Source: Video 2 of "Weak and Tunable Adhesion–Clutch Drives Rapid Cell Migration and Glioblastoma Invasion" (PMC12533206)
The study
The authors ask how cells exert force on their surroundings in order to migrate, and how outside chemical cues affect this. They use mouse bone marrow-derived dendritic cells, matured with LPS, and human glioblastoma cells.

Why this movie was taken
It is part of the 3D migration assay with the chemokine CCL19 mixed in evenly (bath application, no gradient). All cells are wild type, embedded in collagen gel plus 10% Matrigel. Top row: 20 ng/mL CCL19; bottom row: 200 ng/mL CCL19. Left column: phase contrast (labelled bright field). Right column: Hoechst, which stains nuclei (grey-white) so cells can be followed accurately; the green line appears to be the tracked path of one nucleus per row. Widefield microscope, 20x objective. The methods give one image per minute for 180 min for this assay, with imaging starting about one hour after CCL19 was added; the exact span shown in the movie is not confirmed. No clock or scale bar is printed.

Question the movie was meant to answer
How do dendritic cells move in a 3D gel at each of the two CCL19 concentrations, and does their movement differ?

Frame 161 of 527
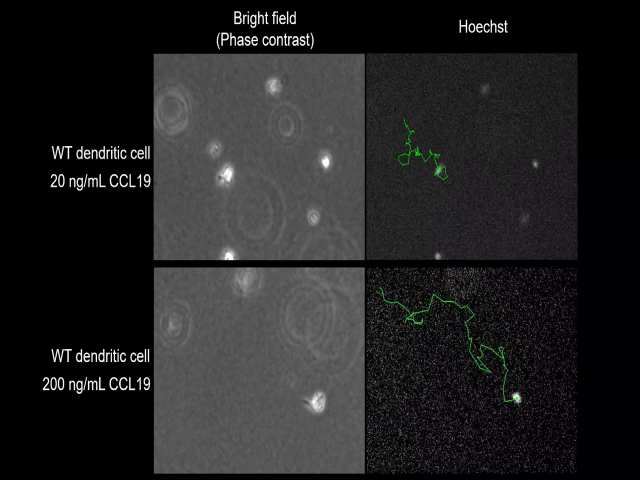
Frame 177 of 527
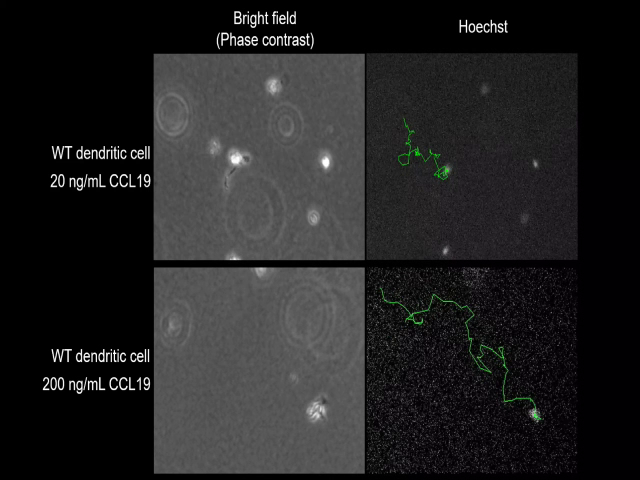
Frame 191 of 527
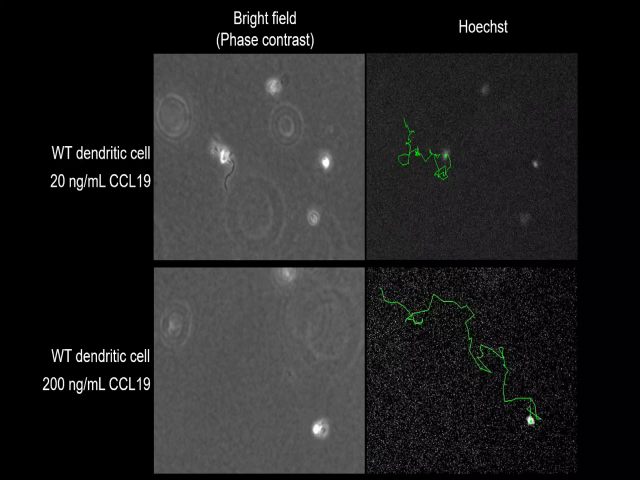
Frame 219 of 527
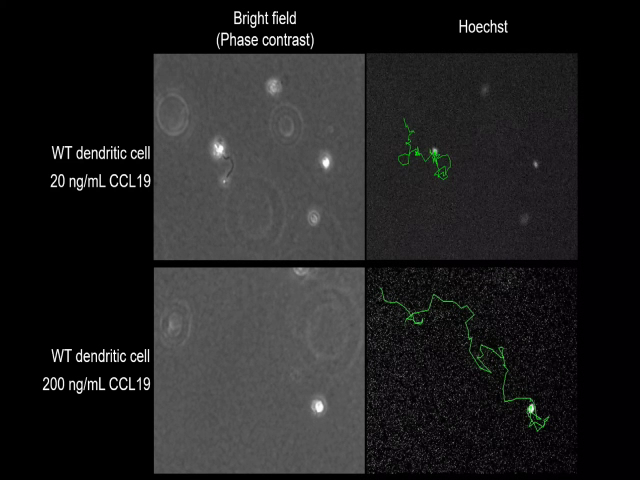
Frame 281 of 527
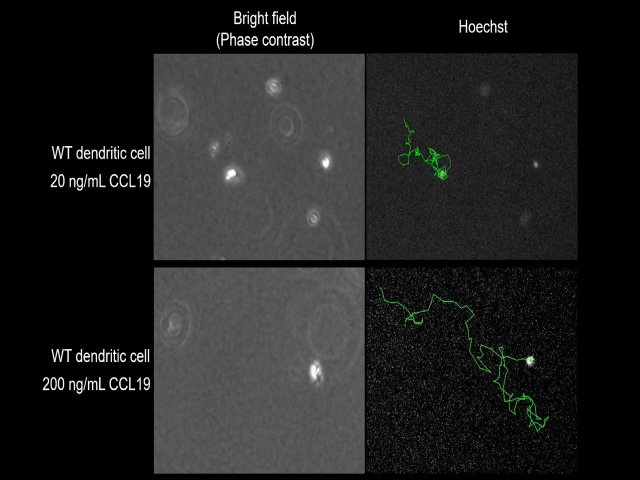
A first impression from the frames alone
A long slack tail outlasts a reversal, is drawn in, and the cell then moves to where its tip had been. Seen: by 177 the low-dose cell has a thin dark process longer than its body. The process stays curved or kinked through 191, 194 and 209 while the body moves and reverses. A bright bead sits near its far tip at 219-223. It is curled against the body at 238 and no longer resolved at 253, and by 268 the body lies near the former tip position. By the notes' conversion (26 frames is about 10 min) it lasts over 20 min. Established: leukocyte rears usually retract quickly by myosin II contraction. Inference: the curved shape suggests low tension or pinning along gel fibres. The bead could be membrane pearling or a snagged adhesion. The later move suggests a retained process may keep a route open, or that an old rear can become a new front.

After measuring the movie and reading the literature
A crawling immune cell's tail stays stuck
In one dendritic cell in a gel, one thin bent tail kept its tip nearly still for about 17 minutes while the body turned around, and was pulled in over about 10 more minutes; whether it influenced the cell's later return to the area is untested.

What is missing comes first. The claim that a kept tail steers the cell needs many tails and a shuffled comparison. There is one event, and my single-cell null crashed. The mechanism needs membrane, myosin, adhesion and fibre images, which this movie lacks. The figure of this experiment, Fig S1, could not be displayed.

What is seen, in one cell and one event: a dendritic cell at 20 ng/mL CCL19 was slow to bring in its rear. At 165-168 a lobe lags behind; as the body leaves, it is drawn into a kinked, then thin dark thread (169-183). It is therefore very probably this cell's own process. Its tip, read by hand in 13 frames from 169 to 212, varies by 0.6 px in x and 2.5 px in y (SD), while the body is about 21 to 37 px away. Counting phase updates, that is about 17 min of near-fixed tip and about 28 min for the whole process. The thread bows into a hook as the body swings back (191-209). A bright bead shows at the tip from 214. The tip then creeps inward, and the thread folds at 229-234, is a stub at 241 and is not visible by 244-246.

Measurements against: the ridge detector caught the thread in 12 of 25 printed frames, a window test did not catch it, and contour lengths were unreliable. Persistence rests on the eye.

The best account is delayed rear retraction with a held tip. Slackness is inferred from a 2D outline. It is not the rule: of three thin tails noticed, the other two were gone within a few minutes (437-443 and 476), and 0 of 3 other movies showed a like tail, though only one was a fair comparison.

The return is weak evidence for guidance. For it, the body approached from 39 to 27 px while the tail was drawn in, and spent 34% of 241-339 within 16 px against 18% before the tail. Against it, the approach stalled; the body was near only about 9 min after the tail had gone and never closer than 13.4 px; and it had been equally near before the tail existed. Its path ran left while the tail looped right. Ordinary revisiting is enough, but is not proved.

The source passages and figures examined do not describe it. Rear-retraction failure in dendritic cells is known after perturbation (PMC12456409; PMC7265309). What is left as new is one wild-type example.

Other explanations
1) The retained tail guides the return, or the old rear becomes a front: about 8%. The test it needs, return compared with shuffled positions or headings over many tails, was not done: the single-cell null crashed before giving a number, and there is one event. For: body-tip distance (to the original tip) already falls from 39 px at 222 to 27 px at 234-240 while the tail is being drawn in, and time within 16 px is higher after (34%) than before (18%). Against: it is 29 px at 246, so the approach stalls; the body is near only from about 268, some 9 min after the tail is gone; it moves down on the left while the tail loops to the right; the area was occupied before the tail existed. Ordinary revisiting of a small area is enough, but is argued, not measured.

2) Collagen fibre or another cell's process: about 4%. Against: it arises from this cell, moves, folds and vanishes into it; no second nucleus is seen at the site. No fibre or membrane image tests this directly.

3) An active protrusion rather than a rear: about 12%. For: folding and shape change at 229-234. Against: the tip does not advance after 171, and the thread forms as the body leaves it behind.

4) Optical, blending or compression artefact: about 1%. Seen across many separate phase updates.

Bead: migrasome, pearled membrane or a tip in another focus cannot be told apart.

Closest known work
Nearest, opened at matched passages: PMC12456409. Human dendritic cells in 3D collagen: WT contract the uropod as they move forward; galectin-9-depleted cells fail to contract the rear, with low RhoA activity. Same: a rear that persists in a dendritic cell in collagen. Differs: a knockdown phenotype. Left as new: one unperturbed mouse cell with a near-fixed tip and a slack-looking tail through a reversal; the passages read showed no such tip tracking.

PMC7265309, opened at matched passages: dendritic cells need microtubule/Lfc/RhoA control to retract protrusions; failure gives elongation, entanglement and fragmentation, including in collagen after nocodazole. Same: failed retraction. Differs: perturbed cells; here the tail is resorbed.

PMC4848558, opened at matched passages: monocytes in collagen; cites very long trailing ends in RhoA/RhoB-null macrophages. Differs in cell and perturbation.

Abstracts only: PMC3808352 (uropod retraction defect in filamin-A-null neutrophils); PMC9786993 and PMC11473597 (migrasomes on retraction fibres).

One search on returning along a trail or retained rear gave no leukocyte paper linking a kept tail to a later return; this is a limited search.

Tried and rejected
Return null (shuffled positions): not obtained; the script stopped on an error first and the call budget was then used up. Fixed-window darkness test: did not find the visible tail, so its negative does not count, but it gives no support either. Dark-ridge detector: 12 of 25 printed frames, so not proof of continuity. Contour tracing: unreliable, some traces followed non-dark pixels. Hoechst track for position: that panel lags phase. No pixel size, so no lengths in micrometres. Fig S1 and Video S8 could not be opened.

